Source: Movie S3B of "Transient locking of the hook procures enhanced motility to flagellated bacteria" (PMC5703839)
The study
The authors film fluorescently labelled flagellar filaments of bacteria swimming in soft agar and in a water-based lyotropic liquid crystal, to study how bacteria change swimming direction in restrictive environments.

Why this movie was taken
It is one of the liquid crystal recordings. It should show Salmonella strain EM800, which forms a single flagellum, in about 12 wt% DSCG. This medium confines swimming to a line along its anisotropy axis. The filament protein carries a cysteine labelled with an Alexa Fluor maleimide dye (488 or 546, not stated for this movie), shown in green; the cell body has no stated label of its own. Single panel, wide-field fluorescence, 100x oil objective, 2 ms exposures. The printed clock runs from 0.00 to 7.05 s over 236 frames (about 33 per second). No scale bar is visible. The circular arrow at lower left probably gives the filament's rotation direction, which the authors infer from its shape; this icon is not explained.

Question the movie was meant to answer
How do the filament's shape and position, and the cell's movement, behave over time as the motor changes rotation direction?

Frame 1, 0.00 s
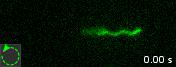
A single Salmonella cell drives one flagellum: a rotary motor in the envelope, powered by ion flow, turns a flexible hook and a long helical filament of flagellin. Here the dye sits on cysteines in that flagellin, so the signal chiefly traces the filament. In other work, counterclockwise rotation keeps the filament in its left-handed "normal" helix, which pushes the cell with the filament trailing. When CheY-P binds the motor and switches it to clockwise, the torque can convert the filament to right-handed, shorter-pitch forms such as curly. In open water, a switch usually reorients the cell; in the aligned DSCG, it is confined to a line, so the experiment asks what reversal does to the filament's shape, its place relative to the body, and the direction of travel.

At the start, the filament lies extended along one axis, its gentle, long waves running to a bright free end, as expected for the normal form. The dimmer, broader haze at the opposite end is probably the cell body, unlabelled by design, so the filament seems to extend from one end of it. The icon appears to indicate counterclockwise rotation, which fits, but one still frame shows neither rotation, handedness nor swimming direction.

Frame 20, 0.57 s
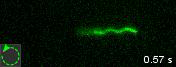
The motor is pushing the cell along its line, and no switch has happened yet. The body haze leads and the filament trails: both ends shift the same way, toward the body, at a slow and fairly even pace. This is what a left-handed normal helix driven counterclockwise should do, and it supports the earlier reading of the icon.

The filament's crests and troughs travel steadily from the body toward the free tip, a little over a tenth of a wavelength per frame, while wavelength and length stay about the same. The helix is therefore turning as a fairly rigid screw, roughly four times per second. A wave running away from the body drives fluid backward and the cell body first. Handedness itself is not resolved, and a whole extra turn between frames cannot be strictly excluded.

In over half a second the cell advances only about a quarter of a helical wavelength, roughly half a micrometre if the pitch is the usual two-odd micrometres. *Salmonella* in water typically swims tens of micrometres per second, so viscous drag from the DSCG is probably slowing both motor and body. The body stays nearly in line with its filament, consistent with alignment by the medium.

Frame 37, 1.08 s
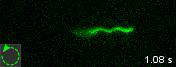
The motor keeps running in the same sense, and the cell is still in its first push. Body and trailing filament have moved on together, body first, by a little over a fifth of a helical wavelength, about the same pace as before. With no pause, reversal or change of waveform, CheY-P at the motor has probably stayed too low to trip the switch, although CheY-P is not measured here.

The waves keep running outward to the free tip, which swings from one side of the axis to the other and back, while crest spacing holds. The helix completes about one and a half to two turns in this half second, a little slower than before. Each turn therefore carries the cell only a small part of one pitch, somewhat over a tenth: the helix slips through the fluid rather than boring through it like a corkscrew in a solid. Such slip is normal for bacteria at low Reynolds number, so the slow travel need not mean that the DSCG has jammed the filament.

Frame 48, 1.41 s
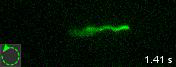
The motor is still in its first push: the cell moves body first, with no reversal and no change in helical form. Body and filament tip shift together by about a quarter of a wavelength in a third of a second, perhaps a little faster than before. The free tip again swings across the axis and back while crest spacing holds, so the filament is still turning as the same normal-type helix.

The body now sits slightly to one side of the filament's axis, and the bright filament begins over part of the haze. A *Salmonella* flagellum can arise from the side of the cell, so the hook is probably letting an off-centre motor drive a filament that trails behind. The body must also counter-rotate to balance the motor's torque, so the offset could be a wobble; the diffuse outline cannot settle this. The earlier "in line" is therefore only approximate: the DSCG holds the travel axis but leaves the body some freedom.

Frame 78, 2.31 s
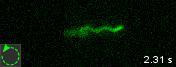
The motor is still in its first push, now nearly two and a half seconds long, with no reversal and no change of helical form. Body and filament tip advance together, body first, by just over a third of a wavelength in 0.9 s, a little under a micrometre if the pitch is normal. The quicker pace suggested in the last note did not last, and the helix turns more slowly too, averaging between three and four turns per second. Its waves still run outward to the tip at normal-type spacing.

The body stays on the same side of the filament's axis throughout. The gap between them widens to its greatest at about 1.7 s, roughly a quarter of a wavelength, and then begins to close, without any fast wobble from frame to frame. The filament's waves can be followed over part of the haze. This favours a flagellum rooted on the side of the cell. The hook is probably bending enough to keep the filament trailing along the DSCG axis, while the body turns slowly beneath it.

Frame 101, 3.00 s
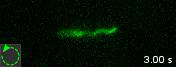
The motor is still in its first push at three seconds: the cell travels body first, with no reversal and no lasting change of helical form. Body and filament tip advance together by about a third of a wavelength, slowly at first and about twice as fast in the second half. The filament's rotation changes with it: the outward-running waves slow to roughly three turns per second and then speed up to about six, while crest spacing stays roughly normal. The cell gains about a tenth of a pitch per turn in both halves, so the uneven pace comes from the speed of the motor rather than from a polymorphic switch or a change in propulsion. Local drag in the DSCG or a change in motor torque could set that speed; the movie cannot separate them.

The body's sideways offset shrinks as the near part of the filament comes to overlie the haze, and the filament dims slightly, as it would on moving out of focus. The body is probably rolling slowly as it counter-rotates, carrying the root of a side-mounted filament around with it, with the flexible hook accommodating the change.

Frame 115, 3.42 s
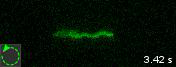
The motor is still driving the same first push: the cell moves body first and the helix keeps its form. Body and filament tip advance together by roughly a quarter of a wavelength in 0.4 s, slightly above the average pace since the push began. The waves run outward throughout at about five to six turns per second while crest spacing holds, so the faster rotation reached at the end of the last interval continues and has not led to a switch.

The filament's axis passes across the body at about 3.2 s, and by 3.42 s the haze lies slightly to the other side of it. The offset has therefore changed sign rather than vanished and returned, and the filament was at its dimmest as it crossed. A side-rooted filament carried around by a slowly rolling body would look like this: it moves from one flank, over or under the cell, to the opposite flank. Thrust along the DSCG axis continues without visible interruption.

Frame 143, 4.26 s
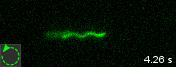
The motor is still in its first push, now past four seconds, and the normal-type helix is unchanged. Body and filament tip advance together, body first, by roughly 0.4 of a wavelength in 0.84 s, close to the average pace of the run. The waves run outward in every frame at between five and six turns per second, somewhat faster than at the start of the run, with just under a tenth of a pitch gained per turn. The motor therefore shows no sign of slowing.

The filament is carried furthest to the new side of the body at about 3.8 s, some two seconds after its greatest offset on the first side, and comes back almost in line by 4.26 s while growing brighter again. The swing has now gone from one flank to the other and started back, with focus changing alongside it. This fits a slow roll of the body carrying a side-rooted filament around, at about half a roll in two seconds.

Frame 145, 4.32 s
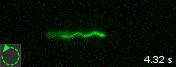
The motor is still turning the normal-type helix in its first push. Crests and troughs shift steadily from the body toward the free tip, together covering about 0.3 of a wavelength in 0.06 s, while the tip and body haze hardly move. Crest spacing holds, so the helix is rotating rather than sliding or changing form. A wave running away from the body pushes fluid backward and the cell body first, as expected of a left-handed helix driven counterclockwise.

Taken at face value, the rate is roughly 5 turns per second, in keeping with the preceding second. With the recent pace of about half a wavelength per second, each turn carries the cell about a tenth of a pitch, fitting the slip noted earlier. Whole turns between frames could still be hidden, but slow rotation against viscous DSCG is plausible, since *Salmonella* motors in water usually exceed 100 turns per second.

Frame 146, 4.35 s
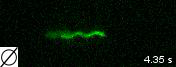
The motor has probably reached the end of its first push: the authors' icon changes from a circular arrow to a crossed circle. It most likely marks a filament that is not rotating, since the study's other recordings use a question mark where the icon changes without a direction and a separate arrow for the opposite sense. The filament is still the same normal-type helix, with unchanged crest spacing and its free tip and the body haze in place. Its waves edge only slightly further toward the tip, by about half the previous step, so this 0.03 s step fits a filament slowing to a stop but cannot prove a halt.

With almost no inertia at this scale, rotation and thrust should end almost as soon as torque does. A motor that stalls and a motor that has just switched to clockwise would both stop the outward wave first, so this may be a prelude to reversal. No right-handed form is visible yet.

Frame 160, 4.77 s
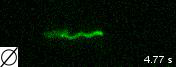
The filament stops driving the cell and is partly drawn in toward the body, probably because the motor has briefly switched to clockwise and begun to change the filament at its base. The body haze advances by only about a tenth of a wavelength in 0.42 s, nearly all of it at the end. The waves first creep outward by about a fifth of a wavelength until 4.47 s, slip back by the same amount, and then stand almost still until about 4.74 s.

From 4.47 to about 4.65 s the free end withdraws by more than a third of a wavelength. At the same time the part beside the body thickens into a broad bend overlying the haze. The labelled filament lost from the outer part reappears next to the body while the total signal stays nearly steady, so filament has been pulled in rather than lost from focus. The outer part keeps its normal-type waves. By 4.77 s the bend has straightened, the end is out again and the waves have begun moving outward.

In other work, clockwise torque turns a normal filament into right-handed semi-coiled or curly forms [PMC11853445]. A conversion starting at the motor end and then abandoned would give this local shortening and full recovery. Neither motor direction nor handedness is seen here, so folding at the hook during a stall remains possible.

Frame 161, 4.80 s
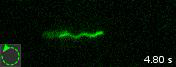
The motor has resumed driving the filament in its original, probably counterclockwise, sense, ending a stop of the filament of about 0.45 s without a reversal of travel. The icon returns to what looks like a counterclockwise arrow, and the filament agrees: its crests and troughs all move from the body toward the free tip by about a fifth of a wavelength in 0.03 s. The outer trough, which had lagged, now moves with the rest, so the whole helix is turning together, with the broad bend beside the body gone. The spacing stays far from the much tighter waves of a curly form.

Taken at face value, this is about 7 turns per second, but a single step could hide extra turns or even backward rotation. The body haze has not yet moved clearly, so renewed thrust remains to be seen.

The outer filament recovered its old form and sense at once, so a switch to clockwise, if there was one, ended before it could spread along the filament. A short stall of the motor or its stators is the main alternative, although it would not by itself explain why filament was drawn toward the body.

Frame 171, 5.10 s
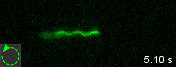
The cell is swimming again, body first: the resumed rotation now delivers thrust, as my last note was waiting to see. The body haze advances by nearly 0.2 of a wavelength in 0.3 s and the filament tip by about the same, at or slightly above the pace before the stop. The helix keeps its normal-type spacing, so the motor restarted in its original sense without a lasting polymorphic change.

Crests move outward, from body to tip, through the whole interval, while the free tip crosses the axis and returns about twice. This gives roughly 6 turns per second, with about a tenth of a pitch gained per turn, although hidden whole turns remain possible. The rate and the slip match those before the stop, so probably the load in DSCG sets this slow speed.

The body had stayed nearly in line with the filament while the filament was stopped. With rotation restored, the filament moves off to the side it first occupied, as expected if the same motor torque rolls the body.

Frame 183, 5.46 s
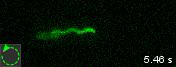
The motor keeps turning counterclockwise, and the restarted cell swims steadily body first, with no second pause or reversal. The body haze and filament tip both advance by about a quarter of a wavelength in 0.36 s, at or slightly above the pace before the pause, so the stall left no visible lasting loss of thrust.

The helix keeps its normal-type spacing while its crests move outward in fairly even steps. Allowing for the cell's own advance, this is close to two turns, or 5 to 6 per second, with just over a tenth of a pitch gained per turn. The agreement with earlier estimates supports a motor running at a steady, load-limited speed, although hidden whole turns remain possible.

The filament shifts sideways while the body barely does, roughly doubling the offset between their axes. The hook is probably flexing as the body slowly rolls, so the DSCG sets the line of travel without holding body and filament strictly coaxial.

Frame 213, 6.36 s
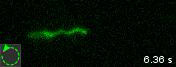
The motor keeps turning in its original counterclockwise sense, and the cell swims body first with no further pause or reversal. Body haze and filament tip advance together by a little under half a wavelength in 0.9 s, so the slightly quicker pace after the restart has settled back to the run's average. The helix keeps its normal-type spacing while its waves run outward at about five turns per second, with just under a tenth of a pitch gained per turn.

The offset between body and filament is greatest at about 5.6 s, on the same side and of the same size as at 1.7 s, and then narrows without closing. By 6.36 s the near filament overlies the haze as it dims and its outline softens, which is a change of focus and not a switch to curly.

The filament has now swung from one flank to the other and back in about 4 s, and its brightness has risen and fallen with the same period, about a quarter-cycle out of step. Sideways and focal movements that alternate like this mean the filament is circling the body. A fairly steady slow roll of a body with a side-rooted flagellum explains it, at about one roll for every 15 to 20 turns of the filament. The DSCG keeps travel along the line throughout.

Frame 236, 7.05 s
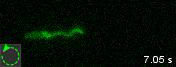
The filament almost stops turning for a second time, and the cell slows with it. From about 6.42 to 6.8 s the free tip stays on one side of the axis and the waves gain only about a tenth to a third of a turn, where the earlier rate would give about two. They then run outward by more than half a turn between 6.8 and 6.95 s and slow again. Body haze and filament tip move together, body first, by only about 0.2 of a wavelength in 0.7 s. The icon still shows counterclockwise throughout.

This slowing differs from the stop at 4.35 s: the free end does not withdraw and no broad bend lasts beside the body. A heavier local load or a drop in motor torque is therefore more likely than another attempted switch. The middle waves change shape from frame to frame and look flattened at 6.81 s, but normal-type spacing returns by 6.93 s. The filament is at its dimmest here, so focus probably contributes, and this is not a polymorphic switch.

Overall, the cell travels a little over three wavelengths along the DSCG axis in nearly thirty filament turns, with one clear stop near 4.35–4.77 s and a restart in the same direction. The filament stays behind the body throughout. The stop bent and shortened only its base, and only briefly; without sustained clockwise rotation, this recording cannot show what a full reversal would do.

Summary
A *Salmonella* cell swims by turning one helical flagellin filament with an ion-driven motor through a flexible hook. Counterclockwise rotation of the left-handed normal helix pushes the cell body first. From 0.00 to about 4.3 s, this cell does that: the body haze leads, the filament trails, crest spacing holds, and crests run from body to free tip at roughly 3 to 6 turns per second. It advances just over three wavelengths in 7 s, roughly 1 µm/s if the pitch is the usual two-odd micrometres, far slower than in water. From 4.35 to about 4.77 s the filament stops turning and the cell nearly stops. The free end withdraws by over a third of a wavelength while filament bunches into a bend beside the body, then extends again; the outer helix does not convert. Outward waves resume by about 4.8 s, thrust is visible by 5.10 s, and the cell continues the same way. Rotation almost stops again from about 6.42 to 6.8 s, without withdrawal. Throughout, the filament circles the body once in about 4 s, probably because the body rolls slowly while the aligned DSCG keeps travel on one line.

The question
This movie answers the question only partly. It shows run, stop and restart, probably including a switch that was abandoned early. During rotation (0.00, 2.31, 4.32 and 5.46 s) the filament keeps a normal-type helix behind the body and the cell moves body first. Between 4.35 and 4.77 s travel nearly stops, and the change is confined to the filament's base: the near part bends and shortens, most strongly near 4.65 s, while the outer waves stand still at normal spacing. It then recovers fully and restarts in its original direction. So the filament can begin to change next to the motor without the rest following, the filament changing poles or the cell reversing. Counterclockwise rotation is inferred from the icon, wave travel and thrust, since handedness is not resolved. What sustained clockwise rotation does to filament shape, position and direction cannot be judged here.

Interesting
First, the stop looks like an aborted switch. Filament signal moves from the outer part to the base while the total stays nearly steady, so defocus is unlikely. Two companion recordings show the crossed-circle icon with related changes: in Movie S3A the base bends and recovers, and in Movie S3C the whole filament collapses onto the body and reappears at its other end. A short clockwise episode that ends before it spreads would explain all three, but a stall with folding at the hook is not excluded. Comparing *cheY* deletion cells in DSCG, with faster imaging, would show whether such events need CheY-P.

Second, the cell gains about a tenth of a pitch per filament turn whether the filament turns at 3 or 6 turns per second, so its pace follows the motor. DSCG may slow the motor more than it changes propulsion per turn. Whole turns could hide between frames, but the smooth slowing and stopping make that unlikely. Imaging at several hundred frames per second across DSCG concentrations would test this.

Third, the filament swings from one side of the body to the other and back in about 4 s, and its brightness cycles a quarter-period out of step. A side-rooted filament carried by a slowly counter-rotating body fits well: roughly one roll per 15 to 20 filament turns. Confidence is moderate, because less than two cycles are recorded. A separate body label with three-dimensional tracking would test it.

